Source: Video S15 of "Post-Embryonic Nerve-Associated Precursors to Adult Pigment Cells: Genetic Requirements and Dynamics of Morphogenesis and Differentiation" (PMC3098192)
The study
The authors ask where the precursors of adult pigment cells are in zebrafish larvae during the larval-to-adult transformation, and how they behave in wild-type fish and in several pigment-pattern mutants.

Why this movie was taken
It is one of a set of time-lapse recordings comparing the behaviour of these cells between genotypes. It shows tissue from a kita mutant larva (kita b5, a presumptive null allele) carrying Tg(mitfa::GFP). GFP, shown as bright signal in a single greyscale panel, reports activity of the mitfa promoter, which marks the melanophore lineage and precursors of melanophores and iridophores. By the paper's general method, larval trunks were isolated, cultured at 28.5°C and imaged on an inverted epifluorescence microscope every 20 or 30 min; which interval applies here is not stated. The movie has 36 frames and covers about 16 h. There is no printed clock or scale bar in the frames seen. Author-added arrows may appear. Exact body region, orientation and stage are not given for this movie.

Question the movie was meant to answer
What do individual mitfa::GFP+ cells do over time in a kita mutant larva?

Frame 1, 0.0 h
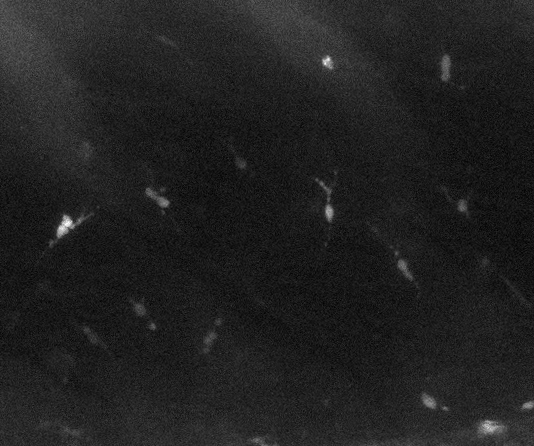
The mitfa::GFP+ cells here belong to a neural-crest-derived population that supplies adult pigment cells. In zebrafish, many such precursors are associated with peripheral nerves and ganglia; during the larval-to-adult transformation they proliferate, move out to the hypodermis beneath the skin, and differentiate as melanophores or iridophores. Mitfa is the transcription factor that drives melanophore fate, but the reporter also marks less committed precursors, so GFP alone does not tell us a cell's fate. Kita, a receptor tyrosine kinase activated by Kit ligand, supports melanoblast migration and survival in embryos. This larva presumably lacks it, so the movie asks whether its remaining precursors still move, divide and survive.

At the start, labelled cells are present without Kita, but they sit singly and well apart. Most have small, spindle-shaped bodies with one or two fine processes, and one sends out a process that forks, a shape suited to exploring or gripping the surrounding tissue. Several lie along a similar oblique axis, perhaps following nerves or muscle-segment boundaries, neither of which is labelled. The brightest cell toward one side has a lobed body that could be two touching cells. A few compact cells show no clear processes; they could be resting, dividing or dying. Motility cannot be judged yet.

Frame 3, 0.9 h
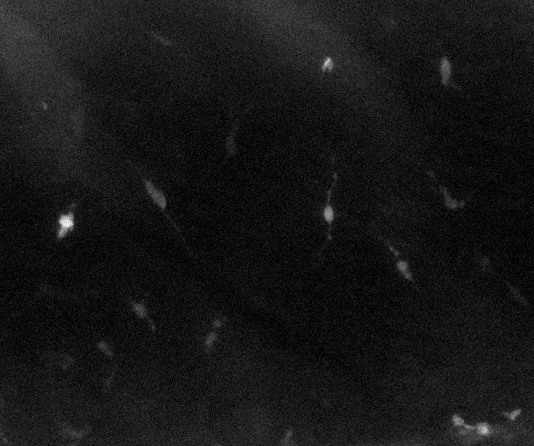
Without Kita, these precursors still remodel their cytoskeleton and some of them move. In under an hour, the forked cell withdraws one branch and keeps the other while its body stays put, as expected if processes are exploratory and only some adhesions are stabilised. A lobed neighbour smooths into a spindle with long processes at both ends. The brightest cell does the opposite, progressively pulling in its long processes until it is compact. It may be releasing its grip before repolarising, rounding up to divide, or beginning to die; no daughters or fragments are visible yet.

Several cell bodies shift in different directions while others hold still, so this is not tissue drift. One precursor near the border of the imaged area closes on a bright neighbour until their signals meet, suggesting contact, though overlap at different depths is possible. Loss of Kita therefore does not abolish motility here, but whether it slows these cells requires the wild-type comparison.

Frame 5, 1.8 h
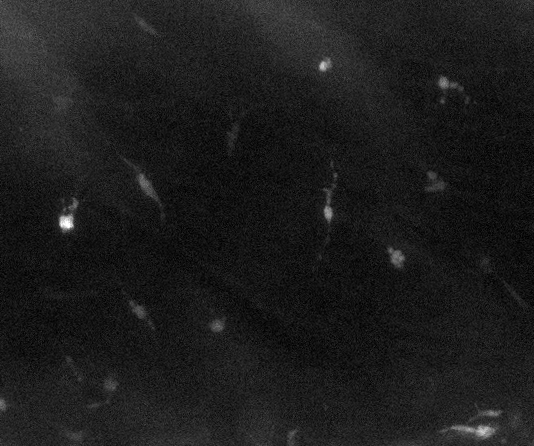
Two precursors are now rounding up, while others continue to crawl or probe. One, a spindle with a beaded process, has drawn itself into a knobbly cluster of lobes. The other first lengthened its side process, then its elongated body shrank to a small round one with a string of beads and a separate speck nearby. Thin retracting processes can bead, but blebbing and fragmentation early in apoptosis look similar. With Kita's survival signal missing, death is plausible but unproven; persistent fragments or fading would support it, regrown processes would argue against it.

The brightest cell put out a process at one end, withdrew it, and now extends looped processes at the other. That favours repolarisation over the division or death I raised earlier. A long spindle slid along its own axis, shortening its rear process as expected of directed crawling. The centrally placed cell regrew a fine process and added a side branch without moving its body, so probing need not produce migration.

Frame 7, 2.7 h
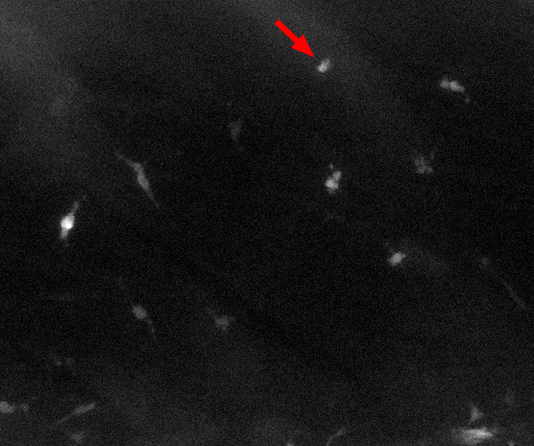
Precursors lacking Kita can complete a full step of migration. The central cell first withdraws its rear process while its body stays put; its body then moves quickly into the beaded process at the opposite end and becomes a compact, lobed cluster. This order suggests that the rear adhesions let go before contraction carries the cell body toward a gripping front, although the motors and adhesions are unlabelled. It also revises my view of this cell as probing without migrating.

The beaded cell that I suspected was dying shifts most of its mass into its bead string. Its separate speck has gone, so the beads now look more like a process being filled than apoptotic fragments. The knobbly cluster tightens and keeps a fine process, which also makes death less likely. The brightest cell regains processes at both ends, supporting repolarisation.

The authors' arrow marks a compact, two-lobed cell that barely moves. It may be dividing, dying or resting; neither separated daughters nor scattered fragments are visible.

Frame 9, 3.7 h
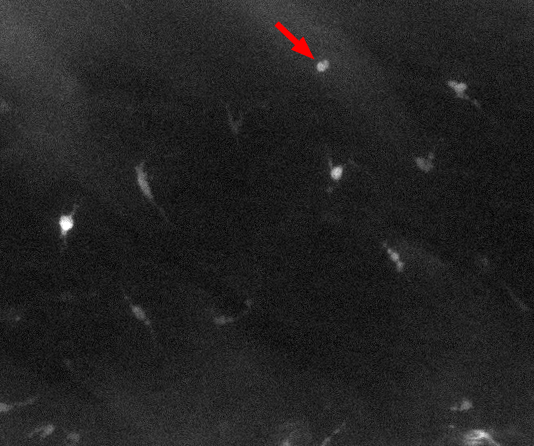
Without Kita, these precursors continue to cycle between extending, shortening and crawling, and none clearly divides or fragments. The long spindle first pulls in one terminal process, then lengthens the opposite one as its body edges that way, repeating the rear-release sequence. A small spindle near the border of the imaged area moves steadily along one line, so migration is not confined to the central cell.

That central cell has gathered its lobes into a smooth, round body while keeping fine processes, which fits a pause to repolarise after its step. A neighbouring compact cell quickly stretches into a beaded string and then shortens slightly; beading here therefore looks like ordinary shape change. A dimmer cell sends out a long, curved process with a swollen tip within about half an hour, probably by rapid protrusion.

The arrowed cell stays in place and becomes rounder, with a faint cleft. Mitotic rounding, early death and quiescence all remain possible; separating daughters or fragments would distinguish them.

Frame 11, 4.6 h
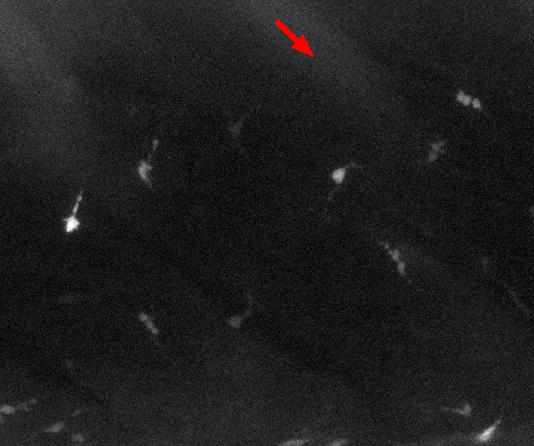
The arrowed precursor is lost, probably by death. It had been compact and nearly immobile since the start, moving less than half its own width, and its GFP held steady to 3.7 h. The signal then vanished within one frame interval, by 4.1 h, leaving no daughters, fragments or migrating cell nearby. Neighbours kept their signal, so general bleaching or refocusing cannot explain it. Late membrane rupture could release GFP this abruptly, and a phagocyte could have cleared the remains; leaving the focal plane is less likely but possible. This argues against the resting or dividing alternatives I left open. Missing Kita survival signalling is a plausible cause, but one loss cannot establish it.

The surviving precursors keep migrating. One spindle withdraws its process, shortens, and only then extends a new process at the opposite end, so it is reversing polarity. The dim cell's body advances toward its curved process. Another spindle lengthens its front, then draws in its rear and shifts forward as a row of lobes, showing again that beading alone does not mean death.

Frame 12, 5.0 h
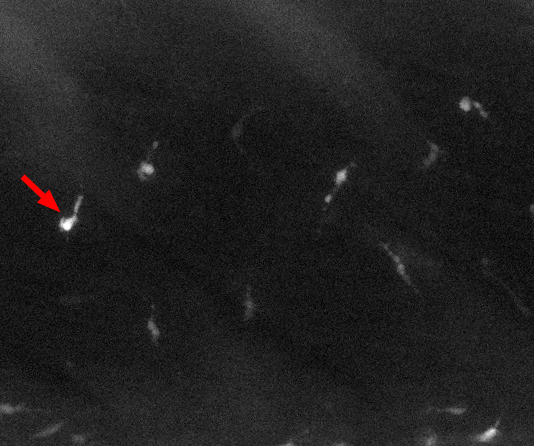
Precursors lacking Kita continue to pull their bodies into processes they have already laid down. The dim cell shows this best: within about half an hour its body moves up into the curved process it had extended earlier, straightens there and keeps a short tip ahead. The process therefore probably gripped the tissue well enough for contraction to draw the body forward. The central cell ends its rounded pause as its body elongates and a bright swelling appears along one fine process, probably cytoplasm entering a new front, though its body has barely moved.

The authors now mark the brightest cell. It stays compact, its one long process becoming shorter and smoother, with only a faint spike at the opposite side. This could be rear retraction before another repolarisation or the start of rounding for division or death; it has neither daughters nor fragments. Its nearest neighbour also rounds up but keeps a swollen-tipped process, so rounding alone does not predict death.

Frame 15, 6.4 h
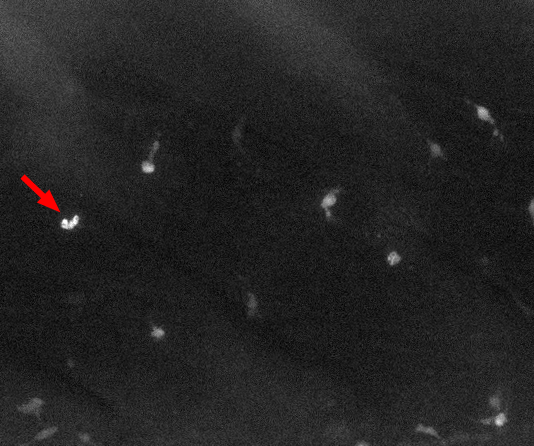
The brightest, author-marked precursor is now dying, probably by apoptosis. In younger kit-mutant zebrafish, melanophores with fragmented DNA are more common than in wild type, and early caspase inhibition saves some cells (PMC3664566). Here the cell loses its long process and, by 5.5 h, has broken within about half an hour into bright, ring-like lobes plus one detached body. That body travels away from the stationary cluster, more than its own length in half an hour, and then disappears. An unlabelled phagocyte may have carried and degraded it, though it could have drifted or left focus. Division is unlikely, since the pieces are unequal, hollow-looking and never spread. The final process retraction I read as possible repolarisation was probably the start of this collapse.

A second precursor may be following. This is the beaded spindle that had earlier balled up and recovered. It stays stretched to 5.5 h, then abruptly collapses into a ragged mass and tightens into a round body with dark internal patches, leaving specks along its former process. Early apoptosis fits best; mitotic rounding is still possible.

Others survive and crawl: the cell near the far edge moves into its beaded process, and the central cell does the same, reversing its earlier step. Losing Kita here thus permits motility while cells die, consistent with missing survival support.

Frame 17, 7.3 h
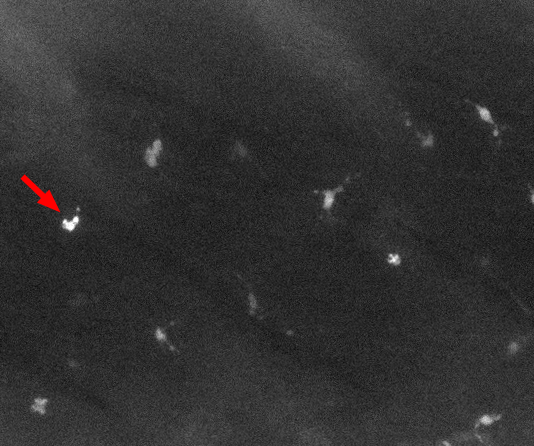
Two precursors are now in the condensing stage of probable apoptosis. The marked cell has stayed put for nearly an hour, its ring-like lobes packing into denser clumps with a small new speck beside them, and it has neither respread nor formed daughters. The collapsed spindle keeps about the same outline but its peak brightness rises by over 40% as the round body with dark patches resolves into a tight cluster of lobes without processes. This makes mitotic rounding less likely and fits condensation and blebbing, although no death marker is present.

Other kita-mutant cells still control their shape. The marked cell's neighbour moves its body contents into its swollen-tipped process, becoming a broad, lobed mass. The central cell withdraws its rear process and branches at the opposite end, probably choosing a new front. A compact cell below the marked one regrows two processes, so its rounding was reversible. Near the edge, a spread cell that still bore processes half an hour ago contracts into a knobbly, brighter cluster; retraction or early death are both possible.

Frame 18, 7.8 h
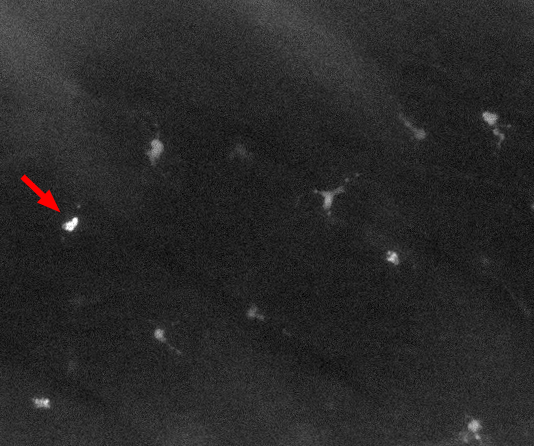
Kita-mutant precursors are still splitting into two groups, those collapsing and those repolarising. The marked cell's remains draw into one dense clump without moving, and its small speck dims by about half. The collapsed spindle stays a process-free cluster whose lobes only rearrange. Half an hour without respreading or daughters fits late apoptosis in both, with the debris not yet cleared. The knobbly cell near the edge may be joining them: it compacts into a brighter, granular row of lobes with no process, so early death now looks somewhat likelier than simple retraction.

Elsewhere, precursors keep remodelling. The spindle near the far edge withdraws one terminal process and rounds its body while the opposite beaded process branches, probably releasing its rear before advancing. Its dimmer neighbour stretches a continuous process back toward a formerly separate-looking speck, so that speck was probably a process swelling, not debris. The central cell holds its body in place as it thins into a three-armed shape, apparently still without a dominant front.

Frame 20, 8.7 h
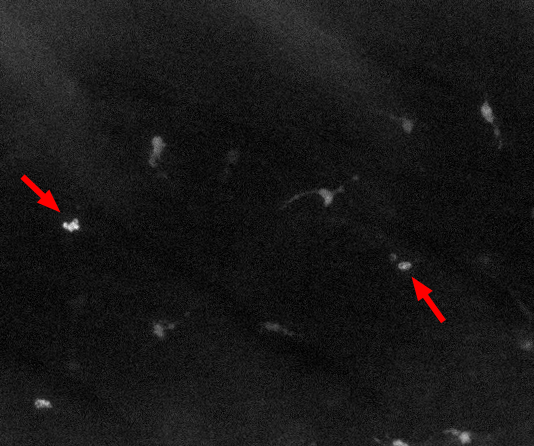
The collapsed spindle is now breaking into separate bodies, making apoptosis much more likely than mitotic rounding. Its cluster first elongates while shifting away from the central cell, then leaves a small, dim fragment behind a brighter, ring-like body, which the authors now mark. The unequal, process-free pieces do not resemble daughters. A phagocyte could be pulling the remains along, but none is labelled. The first marked corpse stays put as its lobes rearrange, and the knobbly cell near the edge still grows no process, so it too is probably dying.

Other precursors keep crawling. The central cell's side arm extends first as beads, then becomes a long, smooth process while its lower arm withdraws, so a front may be emerging. The far-edge spindle contradicts my expected advance: it re-elongates, growing a short process at the end it had withdrawn. Its dimmer neighbour moves its body back along the process it had extended, and a lower cell slides into its own beaded process.

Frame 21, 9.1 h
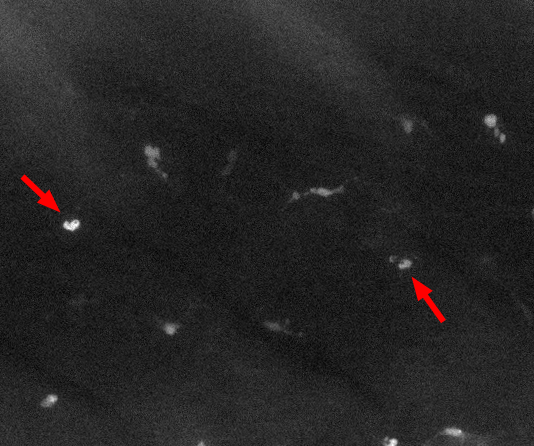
The surviving kita-mutant precursors keep turning processes into paths for their cell bodies. The central cell has withdrawn its lower arm and flattened along its long side process, where a swelling now sits ahead of the body. Cytoplasm is probably entering that process, which supports my earlier reading of it as an emerging front. The far-edge spindle loses the short process it had just regrown, rounds up and shifts toward its beaded end, so the advance I expected was delayed rather than abandoned. Two lower cells also move their bodies into existing side processes, one becoming compact and the other stretched.

Both marked cells remain process-free and in place. The first has contracted into a tight, curved, ring-like mass, while the second rearranges its lobes beside its dim fragment, consistent with uncleared apoptotic remains. The knobbly cell near the edge shifts slightly and smooths into unequal lobes. With no process regrown, its death remains likely, but the displacement makes this less certain.

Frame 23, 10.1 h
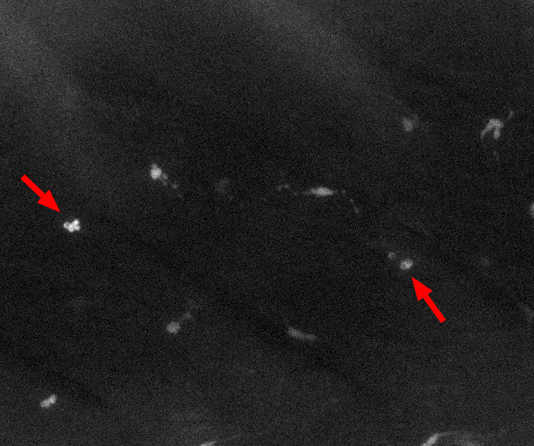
The surviving kita-mutant precursors are still able to complete migration steps, and two show the sequence clearly. The lower spindle first rounds up behind a beaded process, then half an hour later its body lies stretched along that process. The first marked cell's neighbour thins with processes at both ends, then withdraws the rear one and gathers into a compact body further along its beaded front. Contraction against a gripped front, after rear release, would explain both.

The central cell weakens my claim that its side process was becoming the front. The swelling there shrinks, the body stays put, and the opposite process lengthens, so the two ends may still be competing. The far-edge cell shifts its mass toward its beads, then spreads several new arms, probably choosing its next direction.

Both marked corpses stay in place without regrowing processes; the first breaks into tighter lobes and the second rounds beside its persistent fragment. Clearance therefore appears slow. The knobbly edge cell remains two-lobed and process-free, its fate unresolved.

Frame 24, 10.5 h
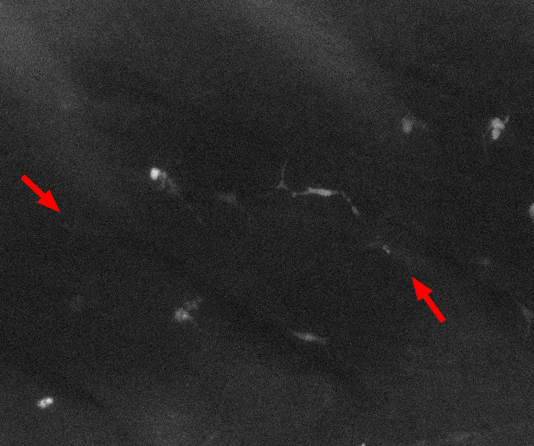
Both marked precursors have now lost their main corpse signal, completing what was probably apoptosis. The two bright bodies vanish in the same frame interval, between 10.1 and 10.5 h, after holding most of their GFP as process-free clusters. They collapsed within half an hour of each other, so a similar delay of four to five hours after collapse could explain the coincidence; a shared disturbance of the tissue is also possible. Only a small fragment of the second remains, displaced toward the central cell. No daughters or respread cells replace them, and nearby survivors and the knobbly edge cell stay bright, so bleaching or refocusing is unlikely. Clearance is therefore not uniformly slow, as I suggested: a long fragmented phase ends abruptly, probably by membrane rupture or by phagocytes removing or degrading the remains. The first arrowed cell's sudden loss fits the same ending.

The knobbly edge cell tightens and brightens without growing a process, so it may be next.

Survivors keep remodelling. The central cell extends a long, forked process at one end while a swelling forms in the opposite process, so its ends still compete. A lower cell shifts its body into its side process, whereas the far-edge cell withdraws its new arms into a lobed mass, a reversal it has shown before.

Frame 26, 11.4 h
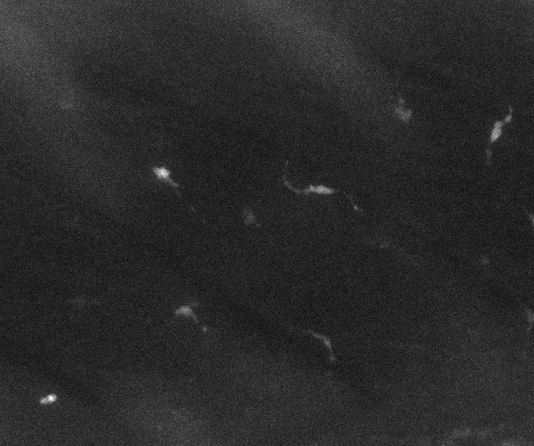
The last remains of the second marked precursor are almost cleared: its small fragment dims over two successive frames while nearby survivors keep their GFP. This slower fading suggests gradual degradation, possibly inside a phagocyte, although loss of focus could contribute. The knobbly edge cell stays compact, bright and process-free, so it remains a candidate for death.

Other kita-mutant precursors still coordinate protrusion with body movement. The lower spindle first bends a new process out at one end, then its body moves into it while its rear trails thinly. A dim cell between the central cell and the first marked cell's neighbour stretches obliquely, then gathers at a new position, a complete step in under an hour. The far-edge cell re-extends from its lobed mass into a two-ended spindle, confirming reversible contraction.

The central cell loses its fork but keeps one curved process; its opposite process nearly disappears, then is visible again along the same path. Its body stays put, so neither end yet dominates.

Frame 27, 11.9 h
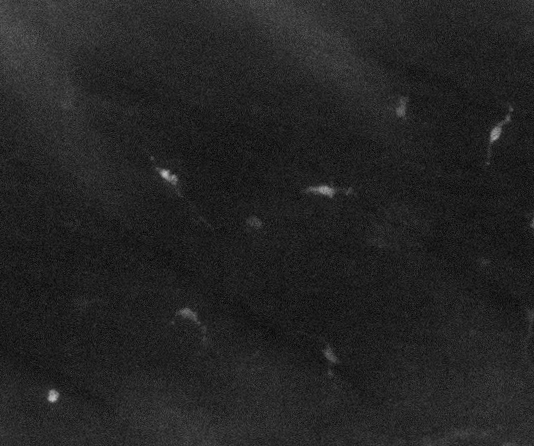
The surviving kita-mutant precursors keep making and dismantling fronts, and the central cell now gives up its longest one. Within one frame interval, its curved process disappears down to a short stub and the opposite process shrinks to a few beads, while the body barely moves. Neither end has won the competition, probably because neither adhesion held well enough to pull the body; loss of fine tips from focus could exaggerate the retraction.

The lower spindle instead continues the step it had begun: its body shortens and shifts into the bent process, with little rear left. The first marked cell's neighbour edges toward its long fine process as a short spike appears behind it. The dim cell rounds up after its recent step, probably pausing.

The knobbly edge cell merges its two lobes into one small, process-free ball. This fits continued condensation before death, but it has not yet fragmented or vanished.

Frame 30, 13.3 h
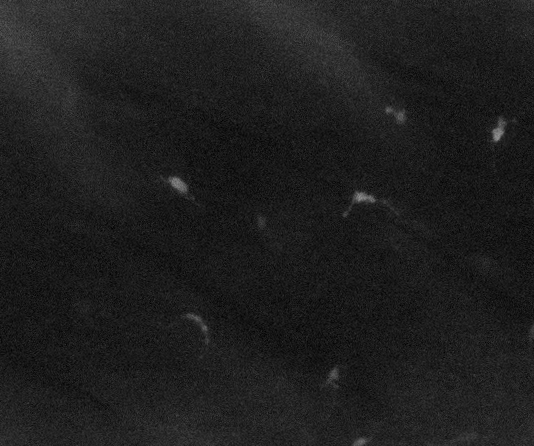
The knobbly edge cell has now been lost, almost certainly by death with an apoptosis-like course. It stays a tight, process-free ball with a slightly darker centre at 12.3 h, then loses all GFP within one frame interval, by 12.8 h, leaving no fragments, daughters or migrating cell nearby. Neighbours keep their signal. It had been condensed for about five hours with little loss of GFP, close to the delay in the two marked cells, so prolonged condensation followed by sudden rupture or clearance recurs among these Kita-deficient precursors, although the cause remains inferred.

The central cell resolves its competition: it contracts into lobes and jumps toward the beaded end, smooths behind a front there, then extends a long process ahead and a short one behind. Those beads were therefore probably still a working front, contrary to my view that neither end held well. The first marked cell's neighbour thickens its long process before its body follows, suggesting cytoplasm flows in first.

The arched lower cell contracts and re-extends along the same curve, making little net progress.

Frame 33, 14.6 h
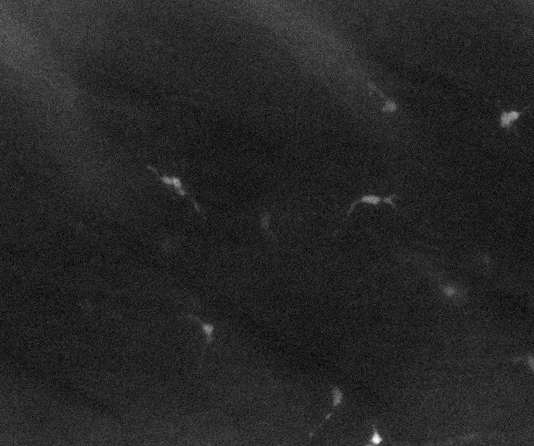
No precursor visibly dies in this interval; the kita-mutant cells are remodelling or crawling. The far-edge cell completes a step: it stretches into a wedge, then pulls in its rear and gathers ahead, leaving a short spike at the front. The arched lower cell collects its body at one end of its curve with only a thin trail behind, so it is no longer just cycling in place as I described. The lower spindle rounds up, arches and shifts toward a long beaded process.

The central cell withdraws most of its long front, and a swelling forms in what is left, then splits into two short branches. Its body barely follows, so cytoplasm can enter a process without committing the cell to it. The first marked cell's neighbour lengthens processes at both ends, probably losing a single polarity.

A bright cell moves into view at the border of the imaged area. A diffuse, process-free body also appears and moves in half an hour about one and a half times as far as the central cell's longest step. It could be an out-of-focus precursor or a phagocyte carrying GFP debris; this speed leans slightly toward a phagocyte.

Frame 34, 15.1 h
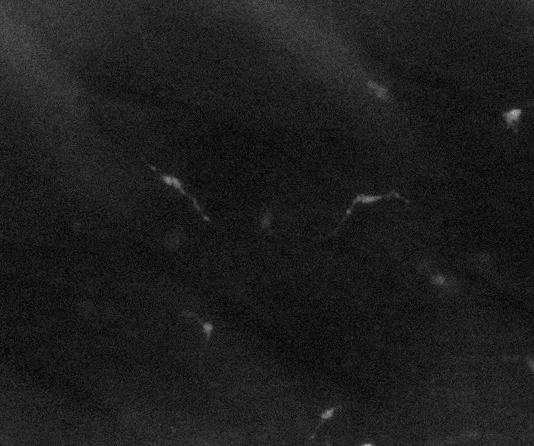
The surviving kita-mutant precursors are still crawling, and none dies in this interval. The lower spindle shows the link between process and body best. Its body slides down the beaded process while the far tip stays nearly in place, leaving a short trailing spike, as expected if the tip is gripped and contraction pulls the body toward it.

The central cell resolves its fork into a single bent, thin arm, and its opposite process lengthens markedly with a bead near the body. Its body stretches and shifts only slightly, so it is again extended between two ends, and the forked side was not a settled front. The first marked cell's neighbour also holds its body still while one process grows smoother and longer.

The far-edge cell loses its front spike and bulges on another side, so its last step did not fix its direction. The diffuse body slows sharply as it advances along a faint streak. That streak was already visible when the body lay several cell lengths away, so it may be a path or unrelated tissue signal rather than the body's own process, and it does not tell us whether this is a precursor or a phagocyte.

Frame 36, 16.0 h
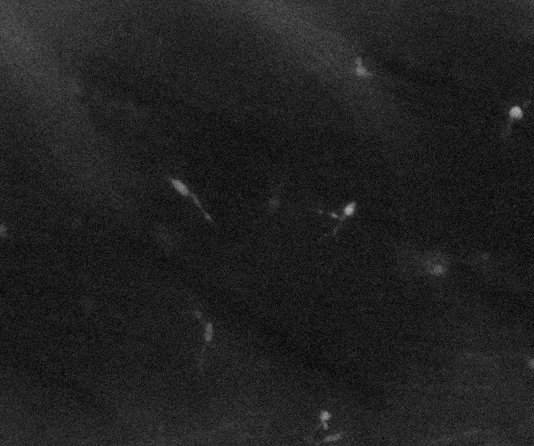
The surviving kita-mutant precursors end the movie still migrating, and none visibly dies in this interval. The central cell resolves its two-ended stretch: its bent arm shortens and fades as cytoplasm gathers toward the bead, then the arm is gone and its compact body lies on the beaded side behind a newly forked front. Rear release followed by contraction probably drove this step. The first marked cell's neighbour likewise loses its rear spike, rounds, then elongates forward while its front tip barely moves, as expected if that tip is anchored. The far-edge cell's dimmer neighbour sends a process ahead and moves its body into that region, continuing a long run alongside an oblique tissue band.

The diffuse body creeps only slightly into a broad, dim lobe ahead of it and stays out of focus, so a precursor and a debris-carrying phagocyte both remain possible. The far-edge cell rounds into a smooth ball but keeps fine processes, which fits a pause; early death or mitotic rounding remains possible.

Across the recording, four precursors were probably lost by death and none clearly divided. Motility thus persists without Kita, but linking the losses to missing Kita needs the wild-type comparison.

